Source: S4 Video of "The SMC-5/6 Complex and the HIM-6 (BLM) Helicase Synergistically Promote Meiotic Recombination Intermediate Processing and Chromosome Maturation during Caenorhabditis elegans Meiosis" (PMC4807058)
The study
The authors combine mutations in the SMC-5/6 complex (related to cohesin and condensin) and in HIM-6, the worm BLM helicase, and examine meiotic DNA repair, crossovers, chromosome structure and chromosome segregation.

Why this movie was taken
It belongs to a set of live recordings of meiosis I and II in wild type, each single mutant and the double mutant. This one is the smc-5(ok2421); him-6(ok412) double mutant. The embryo was dissected from the mother and mounted on an agarose pad. GFP-tagged histone H2B (label "GFP-HIS") marks chromatin, shown in grey. Single panel, widefield DeltaVision microscope. The printed clock runs from 0' 00" to 87' 00" in 176 frames, about 30 s apart on average (the methods state capture every 10 s; the difference is not explained). The recording runs long, so it may extend beyond meiosis. No scale bar.

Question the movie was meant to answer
How do the chromosomes behave and separate during the two meiotic divisions in the double mutant, compared with wild type and the single mutants?

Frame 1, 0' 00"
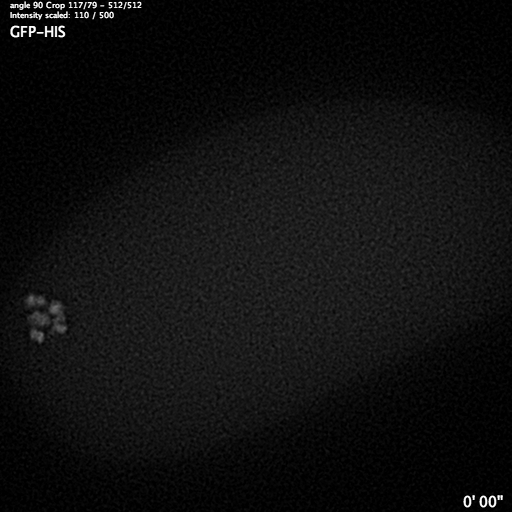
The newly fertilized C. elegans egg still has to finish both female meiotic divisions, and its maternal chromosomes are condensed and gathered beside the cortex at one end, most likely the future anterior. GFP-H2B marks five or six compact bodies, several two-lobed, in a rosette with one near the middle. That fits prometaphase or metaphase I, with the plate perhaps seen end-on; the spindle itself is unlabelled. The faint haze filling the egg is probably unincorporated maternal histone, and no sperm chromatin is evident in this view.

In wild-type worms, six homologue pairs, each joined by a crossover and sister cohesion, line up on a small spindle without centrioles. Anaphase I parts the homologues and anaphase II the sisters, each discarding one set into a polar body, and the spindle's place at the cortex keeps those bodies small.

Separation requires that recombination intermediates be resolved first. HIM-6/BLM unwinds joint DNA molecules and promotes crossovers, while SMC-5/6 helps repair or prevent persistent ones. Without both, leftover DNA links could hold chromosomes together as they are pulled apart, and missing crossovers could leave univalents. The count here cannot settle that, since bodies overlap. Nothing is separating yet, so anaphase I will be the first test.

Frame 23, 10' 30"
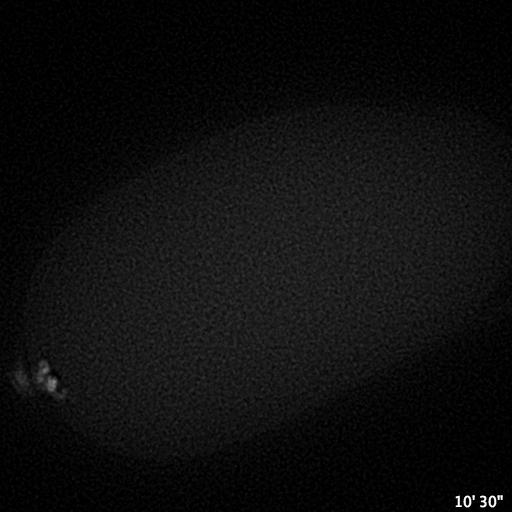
The egg has gone through anaphase I, and its chromosomes did not part cleanly. The rosette first drew into a compact ball by 3' 00", probably as the spindle shortened and turned, which in wild-type worms precedes anaphase. By 5' 00" two chromatin masses were moving apart but still joined. Several parallel GFP-H2B strands spanned the gap until about 7' 00", then dwindled to one thin strand that was still there at 10' 00". Because the strands carry histone, they are chromatin under tension. In the study's wild-type recording the sets part at this stage with an empty gap. Unresolved recombination intermediates, expected without SMC-5/6 and HIM-6, are the likely cause, though entangled or lagging chromosomes could look similar.

At 10' 30" no strand is visible across the gap. It may have been resolved, broken, stretched too thin to detect or left the focal plane. The faint outer set is probably becoming the first polar body, while the inner chromosomes, retained for meiosis II, form an uneven row with a dim tail. The inner mass looked larger at 8' 30", but viewing angle prevents calling this unequal segregation.

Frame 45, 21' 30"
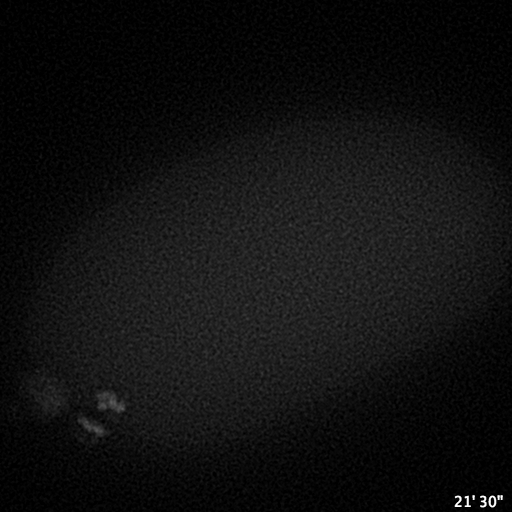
The egg has gone on to meiosis II and split its retained chromosomes again, so the incomplete first separation did not stop the cycle. At 12' 30" a GFP-H2B strand again linked the first polar body's chromatin to the inner set; its apparent loss at 10' 30" was therefore probably a focal effect rather than resolution. At 14' 00" and 16' 00" a thin bar of chromatin lay between the polar-body mass and an irregular inner cluster. It could be trailing material from anaphase I or part of the meiosis II set.

By 18' 00" the inner chromatin was dividing into two sets, and at 19' 30" these were clearly apart, with a small speck between them that suggests lagging or stretched chromatin. The set nearer the cortex still tapered toward the first polar body, consistent with a surviving link.

Now two sets lie apart without a visible bridge: the cortical one is probably bound for the second polar body, the inner one for the maternal pronucleus. The blurred first polar body lies out of focus, so links to it cannot be judged.

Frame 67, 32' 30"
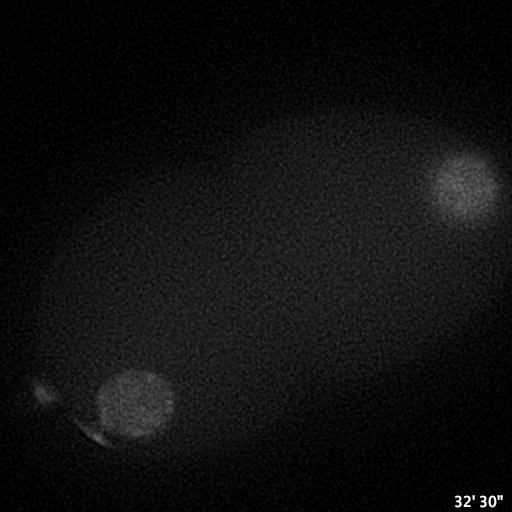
The egg has left meiosis and is building two pronuclei, so the faulty divisions did not block cell-cycle exit. By 23' 30" the inner set was losing its compact outlines, and by 25' 00" it was a round maternal pronucleus, which has since widened by about half again. A second nucleus, almost certainly the sperm's, appeared at the opposite end by 25' 00" and grew similarly, supporting the earlier assignment of the meiotic end as anterior. Swelling and rising GFP-H2B signal fit chromatin decondensation and import of maternal histone through new nuclear envelopes, although focus also affects brightness.

The chromatin beside the maternal pronucleus stayed condensed, as expected for the second polar body. At 32' 30" it is drawn into a thin arc tapering toward the first polar body. This could be a persisting chromatin link, but similar arcs lie along the shell beside the polar bodies in the study's wild-type recording, so a polar body flattened against the eggshell is at least as likely. No micronucleus is evident in this plane, but one round pronucleus does not prove a correct chromosome set. A shallow indentation of the egg's flank from about 28' 00" probably marks early cortical contractions.

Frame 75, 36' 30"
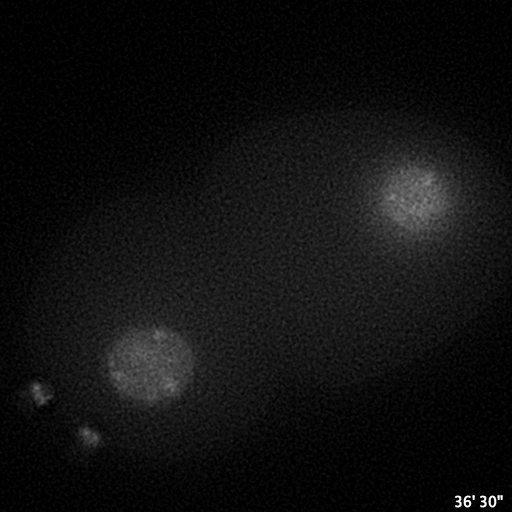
The zygote has begun bringing its two pronuclei together. The sperm pronucleus leaves the posterior cortex from about 34' 30", and the maternal one, after little movement, shifts clearly inward between 36' 00" and 36' 30". In wild-type worms, dynein draws the maternal pronucleus along microtubules from the sperm centrosomes, while cortical flow helps move the sperm pronucleus; neither is labelled here. The shallow waist around the egg fits pseudocleavage, part of that cortical activity.

The maternal pronucleus is still enlarging, and bright GFP-H2B foci at its edge by 36' 30" suggest that chromosomes are starting to condense for the first mitosis. The sperm pronucleus is too blurred to compare.

The second polar body's arc lengthens until, at 33' 00" to 33' 30", its faint end reaches the first polar body. It then shortens, is a lumpy cluster by 36' 00" and is compact by 36' 30". A chromatin link may have stretched and given way, but the arc follows the eggshell, as similar arcs do in the wild-type recording, so a polar body flattening and rounding up or turning explains it as well. No strand now joins it to the first polar body in this plane, but that does not prove separation.

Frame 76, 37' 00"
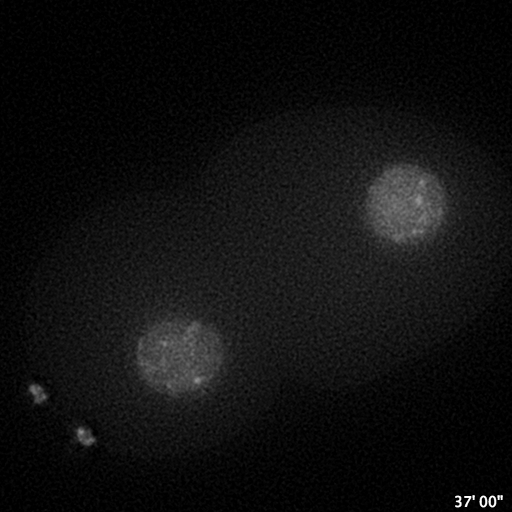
The maternal pronucleus is now migrating quickly toward the sperm pronucleus, covering about a third of its own diameter in 30 s, while the sperm pronucleus advances much less. This unequal approach fits dynein hauling the maternal pronucleus along microtubules from the sperm centrosomes, though neither is labelled. The waist around the egg persists, so pseudocleavage probably overlaps with migration, as in wild-type worms.

The sperm pronucleus has come into focus and can now be compared: it is nearly as large as the maternal one, and both carry small GFP-H2B foci, several near the rim, over a diffuse interior. Both sets therefore appear to be at a similar early stage of condensation, although foci this faint are partly focus-dependent.

Both polar bodies' chromatin stays compact at the anterior while the maternal pronucleus leaves, with no visible strand or distortion between them. That argues against a strong tether surviving meiosis II, but a thin or out-of-focus link, or unequal chromosome numbers, would escape detection.

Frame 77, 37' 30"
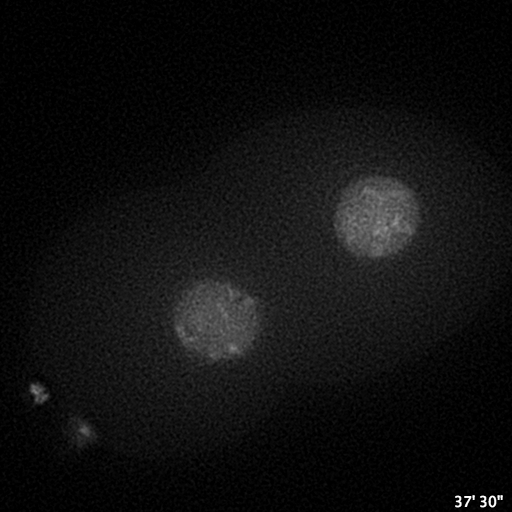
The two pronuclei are now closing in faster and from both sides. In 30 s the maternal pronucleus advances a little over half its diameter and the sperm pronucleus about a third of its own, nearly halving the gap. The maternal speed-up fits dynein gaining more hold as the pronucleus enters denser parts of the sperm aster, as proposed from wild-type worms. The sperm pronucleus, carrying the centrosomes, is probably being drawn inward by the same microtubule forces, perhaps with help from cytoplasmic flow.

A bright GFP-H2B focus stays at the same edge of the maternal pronucleus, suggesting travel with little rotation. Both pronuclei are now about the same size and look grainy, with hints of short strands, which supports early condensation in step, though individual chromosomes cannot be counted.

The polar bodies stay at the anterior as the maternal pronucleus leaves, one blurring out of focus. No strand stretches after it, further weakening the case for a strong surviving tether.

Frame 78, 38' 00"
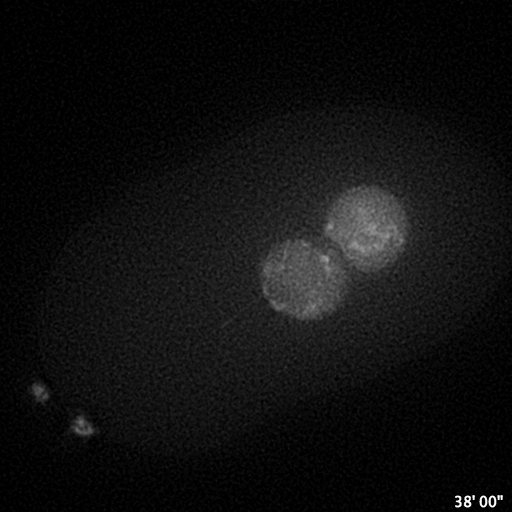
The pronuclei have met in the posterior half of the egg, and the maternal one may be trailing a chromatin thread. It covered slightly more than its own diameter in 30 s, about twice its previous step, while the sperm pronucleus moved only about a sixth of its own. That fits dynein pulling hardest close to the sperm centrosomes. The waist around the egg has largely relaxed, as pseudocleavage does near pronuclear meeting in wild-type worms.

A very faint, straight line runs back from the maternal pronucleus's rear edge and points at the polar body now back in focus. If this is GFP-H2B, it is probably a DNA link left unresolved by the meiotic divisions and pulled taut by migration. My earlier argument against a surviving tether was therefore too strong. The line fades before reaching the polar body and appears in one frame, so its attachment is unproven.

Bright foci and rim strands in both pronuclei suggest continuing condensation.

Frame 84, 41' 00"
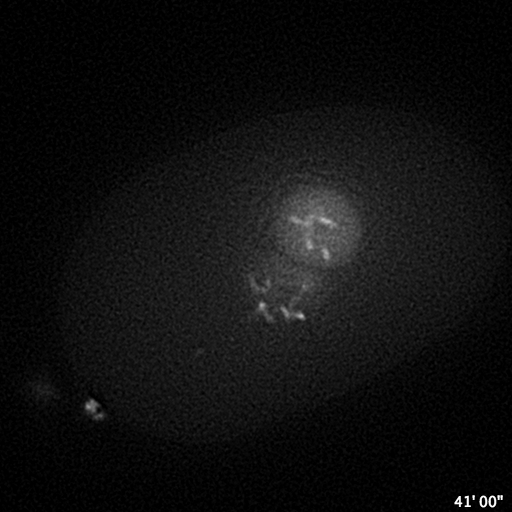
The joined pronuclei are moving toward the egg's centre, but the maternal one is losing its integrity well before its partner. From 38' 30" its diffuse GFP-H2B fades and its outline shrinks, until by 41' 00" condensed chromosomes lie in an open cluster with little nucleoplasmic signal around them. The sperm pronucleus stays round and retains its diffuse pool, although rods now inside it show that it too is condensing. In wild-type worms the two envelopes normally break down nearly together.

The maternal envelope has therefore probably ruptured or become permeable early. A tether could be the cause: at 39' 30" and 40' 00" a chromatin strand protrudes from its anterior side, beyond the rim and toward the polar body. This strengthens the case that the thread at 38' 00" was real DNA. A faint speck between the chromosomes and polar body at 41' 00" could be a broken remnant. Weak envelope assembly, or delayed mitotic entry in the sperm pronucleus, could also explain the asynchrony.

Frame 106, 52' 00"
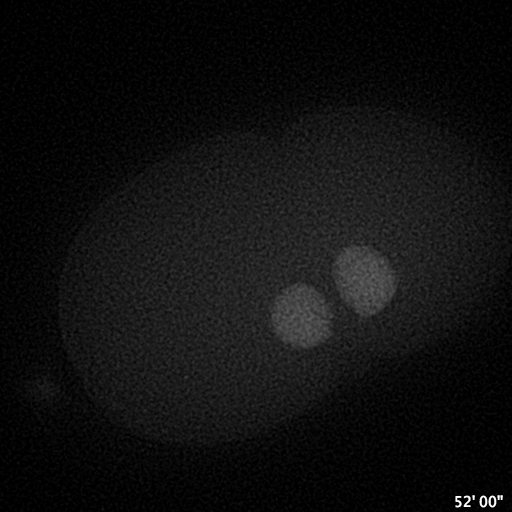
The zygote has gone through its first mitosis, and a thin DNA thread still linked its daughter nuclei as they re-formed. The sperm pronucleus's diffuse GFP-H2B fell mostly between 41' 00" and 42' 00", so its loss began about two minutes after the maternal one's but both ended together. Both parental sets then congressed into one tight metaphase plate by 44' 30". No chromosome strayed toward the polar bodies, so any meiotic tether no longer impeded alignment.

Anaphase was under way by 45' 30". A faint GFP-H2B thread spans the gap at 47' 00" and 47' 30", and at 50' 00" it runs between beaks that the re-forming nuclei point at each other. Replication or repair links left without SMC-5/6 and HIM-6, or a dicentric chromosome from meiotic damage, could cause this.

The nuclei have since swollen and decondensed but stay close; their centres stopped separating after about 48' 30". From 47' 00" to 52' 00" their spacing grows by only a quarter, whereas in the study's him-6 single-mutant recording it grows about 2.5-fold over the matching five minutes. A tether is the likely brake, though weak spindle pulling remains possible. A furrow indents the flank from 48' 30" but remains shallow, so cytokinesis may be slow or obstructed.

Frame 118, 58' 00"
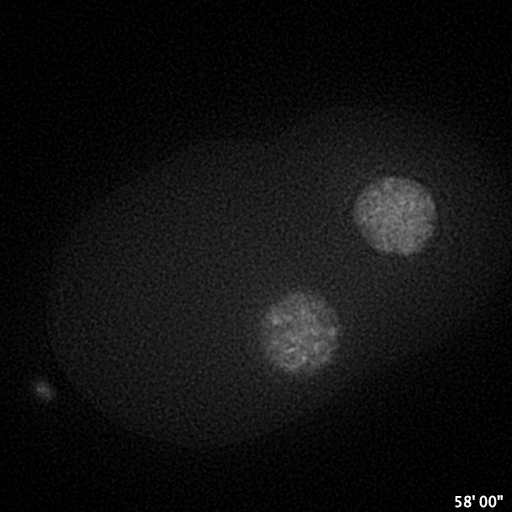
The two daughter nuclei have grown through interphase and finally moved apart, so my suggestion that a tether was holding them close applies at most to a temporary delay. Their centre spacing roughly doubles between 52' 00" and 58' 00", mostly because the posterior (P1) nucleus moves away while the anterior (AB) nucleus shifts little.

The P1 nucleus still shows signs of a strained DNA link. Its pointed side narrows to a nub by 55' 00" and a short tail at 56' 00", trailing behind its movement but not aimed directly at AB. This could be a bridge remnant caught near the division plane, or a deformed envelope. By 58' 00" it is gone from view, perhaps retracted, broken or out of focus.

Both nuclei enlarge and gain GFP-H2B. AB now shows distinct bright clumps while P1 remains finely grained, suggesting AB is condensing first. AB also leads P1 in wild-type embryos, so this asynchrony alone is not a defect. Without a membrane marker, completion of cytokinesis remains uncertain.

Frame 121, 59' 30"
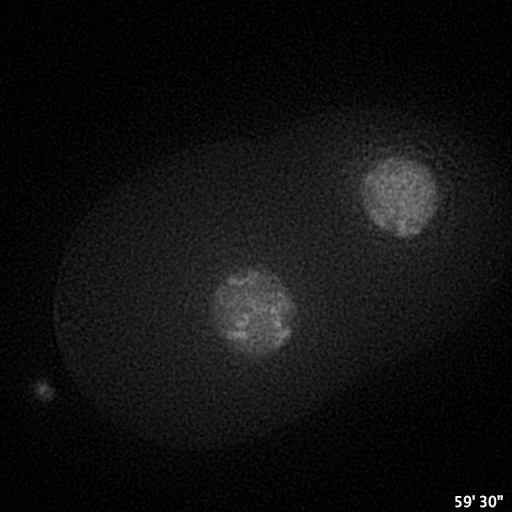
The AB nucleus is condensing its chromosomes for the second mitosis while moving toward the middle of the anterior half of the embryo. Scattered GFP-H2B clumps give way to fewer, brighter short rods, many near the rim, by 59' 30". Its diffuse histone pool and round outline persist, so the envelope is probably still largely intact.

AB barely moves until 58' 30", then speeds up, covering over half its diameter by 59' 30". Microtubule forces on its centrosomes, unlabelled here, probably centre it before spindle assembly, as in wild-type worms. The gap to P1 widens by about a fifth with no visible bridge, arguing against a strong tether, though not against a fine thread.

P1 drifts more slowly and stays finely grained, strengthening the case that AB is ahead. The P1 nub I called gone may persist in reduced form: a small bright point marks its trailing edge from 58' 30", and the nucleus tapers there at 59' 00". This may be remnant bridge chromatin or simply a peripheral focus.

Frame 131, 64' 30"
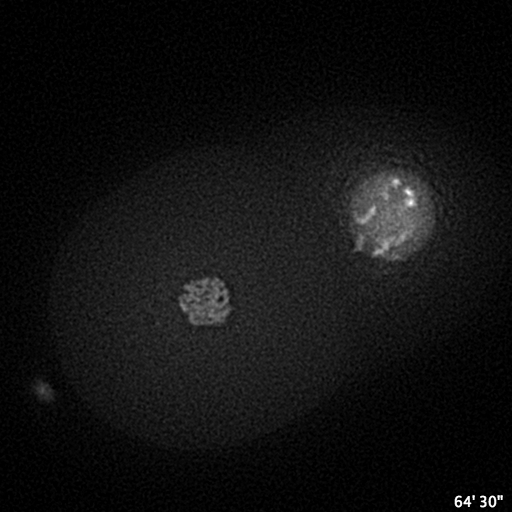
The AB cell has entered its second mitosis while P1 is still in prophase. AB's diffuse GFP-H2B persists at 61' 00" but is largely gone by 62' 00", leaving scattered rods, so its envelope has become permeable. Within about a minute its chromosomes gather into a narrow, uneven band, then by 64' 30" form a compact speckled disc. This is probably the metaphase plate turned face-on as the spindle tilts, although one early anaphase set seen end-on could look similar. No stray chromosome is visible in this plane, so any damage has not prevented congression.

P1's chromosomes condense from fine grains into bright rods inside a persistent diffuse pool. P1 therefore lags AB by at least 2.5 minutes, near the wild-type asynchrony; DNA-damage checkpoint signalling can lengthen this lag, but extra delay is not yet shown.

At 64' 30" a short rod juts from P1's AB-facing side beside a notch. It may be residual bridge chromatin, or an envelope indented by a centrosome before breakdown.

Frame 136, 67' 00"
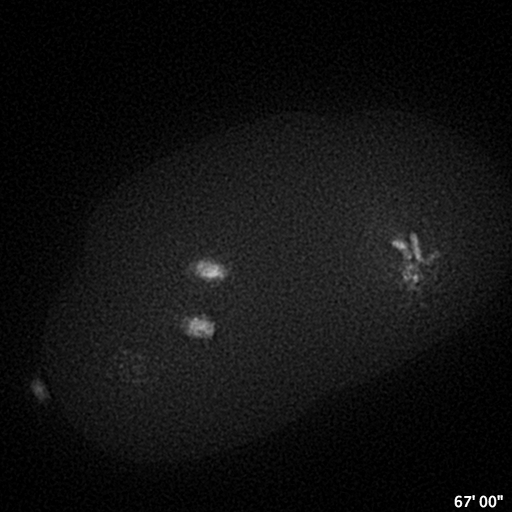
AB has entered anaphase of its second mitosis, while P1 is only now reaching mitosis proper. AB's disc shrinks and blurs by 65' 30", then at 66' 00" one chromatin set is sharp beside a defocused one, so the spindle was seen nearly end-on, as I suspected. By 66' 30" both sets lie in view and their spacing grows by about a fifth in the next 30 s. No bridge or laggard shows between them now, but the earliest separation occurred along the line of sight.

P1's diffuse GFP-H2B disperses between 66' 00" and 66' 30", marking nuclear envelope permeabilization. Its rods then gather into a splayed, incomplete band, typical of prometaphase. AB's pool fell between 61' 30" and 62' 00", so P1 lags AB by about 4.5 minutes, against roughly two in wild-type embryos [PMC7859328]; this revises my "near wild-type" reading. Checkpoint delay from unrepaired DNA is plausible, though temperature or imaging stress could contribute.

The rod jutting from P1 is not seen after 64' 30". A faint granular ring near AB's anterior end resembles granular patches in the cytoplasm of the study's wild-type recording, so it is weak evidence for an extra nucleus or displaced chromatin.

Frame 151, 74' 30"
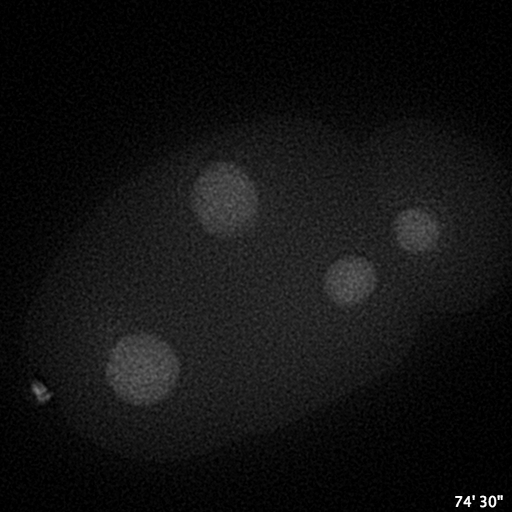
Both cells have completed their second mitosis, so the embryo now has four nuclei, in the positions expected of ABa, ABp, EMS and P2. AB's daughters decondense first, becoming diffuse by 69' 30", and their spacing roughly triples as they swell. Their initially crosswise pair turns oblique, one toward the anterior, probably because the eggshell confines the spreading cells.

P1 aligns a tight plate by 68' 30", splits it into parallel sets along the long axis by 69' 30", and decondenses them after 72' 00". Its anaphase trails AB's by about 3 to 5 minutes, like its envelope breakdown, so its delay probably arose before mitosis rather than in a prolonged spindle-checkpoint arrest. Neither cell's new nuclei form beaks or micronuclei in this plane, unlike at 50' 00"; gross bridges seem absent, but aneuploidy and fine threads remain possible.

Indentations on both flanks near the gap between EMS and P2 suggest cytokinesis. AB's daughters are larger, fitting earlier nuclear assembly and a larger parent cell. The granular ring's identity stays unresolved: ABa's nucleus now occupies that region.

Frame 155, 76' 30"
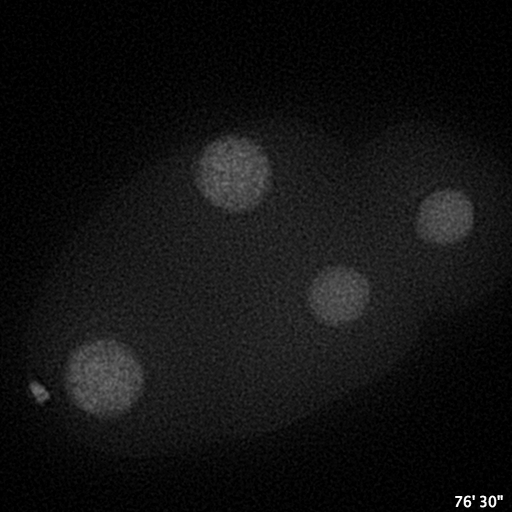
The four-cell embryo is in interphase, and each nucleus is growing and moving away from its sister. EMS and P2 swell most, with diameters up by roughly a fifth and a quarter, while the older ABa and ABp nuclei grow only slightly. Thus P1's daughters are still catching up in nuclear assembly, probably by importing proteins through their rebuilt envelopes. Smooth GFP-H2B throughout, without rods or bright clumps, shows that none has visibly begun condensing for the next mitosis; DNA replication is probably under way but is not reported here.

EMS–P2 spacing grows by about 60% and ABa–ABp by nearly 30%. Microtubule forces on their centrosomes, together with cell-shape relaxation after cytokinesis, probably carry them outward.

The nuclei stay round, without beaks or visible threads, so strong tethers between sisters look unlikely. The polar-body chromatin stays compact and still as ABa's nucleus approaches. Fine links and aneuploidy remain untestable.

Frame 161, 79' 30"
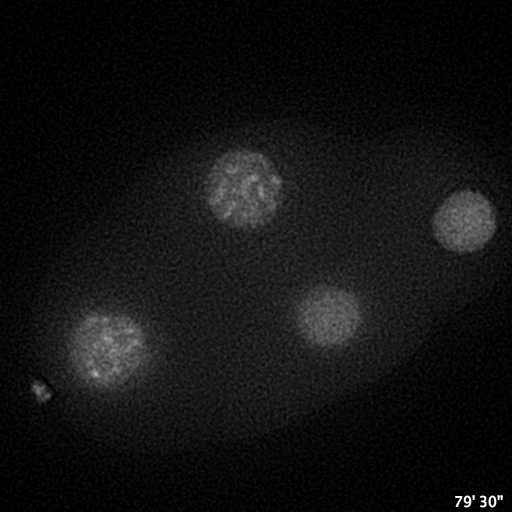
ABa and ABp have entered prophase nearly together, while EMS and P2 remain in interphase. Faint graininess in the AB daughters' nuclei from about 77' 00" sharpens into bright GFP-H2B clumps and, especially in ABp, short threads by 79' 30": chromosomes compacting, probably by condensin. Their diffuse histone pool and round outlines persist, so the envelopes are probably largely intact. ABa's softer pattern may reflect focus rather than delay. EMS and P2 stay smooth and enlarge slightly, as expected from P1's earlier lag and from the slower cycles of this lineage in wild-type worms.

ABa and ABp have also stopped moving apart. From about 78' 00" they turn inward, reducing their spacing by roughly a sixth, probably as microtubules centre their centrosomes before spindle assembly, as inferred for AB. EMS and P2 separate by about another quarter.

ABa's nucleus withdraws from the stationary polar-body chromatin without a visible strand, arguing against a strong tether there. Condensation shows cycle progress, but not complete repair or a correct chromosome set.

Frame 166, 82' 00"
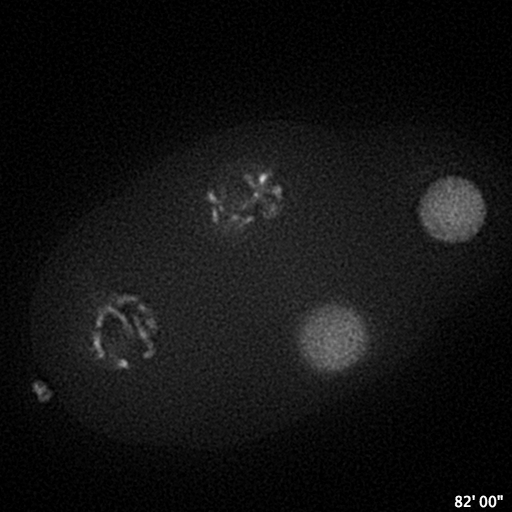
ABa and ABp have left prophase, and their nuclear envelopes have become permeable. ABa loses most of its diffuse GFP-H2B between 81' 00" and 81' 30" and ABp by 82' 00", so these sisters are only about half a minute apart. ABa leading confirms that its softer look at 79' 30" was a focus effect rather than delay. The freed histone probably adds to the brighter cytoplasmic haze.

Before this, clumps resolved into long rods and curved threads as the chromosomes compacted. ABa's chromosomes now trace a shrinking, hollow shell, probably still near the old envelope, and neither cell has formed a plate. Both nuclei kept moving toward each other, closing their spacing by roughly a seventh.

About 20 minutes separate AB's and ABa's breakdown, close to the zygote-to-AB interval, so delay is not obviously mounting. EMS and P2 remain smooth and slightly larger, still in interphase. Chromosome number cannot be judged from one plane.

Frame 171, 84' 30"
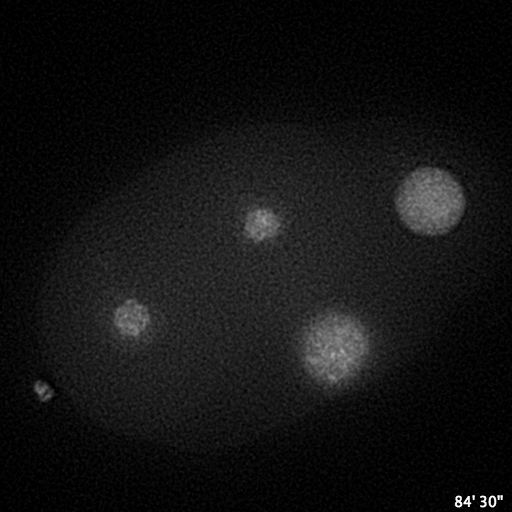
ABa and ABp have aligned their chromosomes and probably both entered anaphase. Their rods gather into round, speckled discs by 83' 00" to 83' 30", which then shrink by over a third by 84' 30". As in AB, this fits plates seen face-on and then one daughter set of each viewed end-on, its sister out of focus. In wild-type embryos these cells divide left-right, perpendicular to this view. Bridges along the line of sight would therefore be hidden. Roughly three minutes from envelope breakdown to probable anaphase argues against prolonged spindle-checkpoint arrest.

A bright speck at ABa's anterior edge at 82' 30" stands clear of the disc at 83' 00" and is gone by 83' 30". It may be a late-congressing chromosome, or a fragment from unrepaired damage; worm fragments can often still bind microtubules because kinetochores span the chromosome. It either joined the plate or left focus.

EMS turns clumpy, probably entering prophase, while P2 stays smooth and drifts inward, matching the wild-type order.

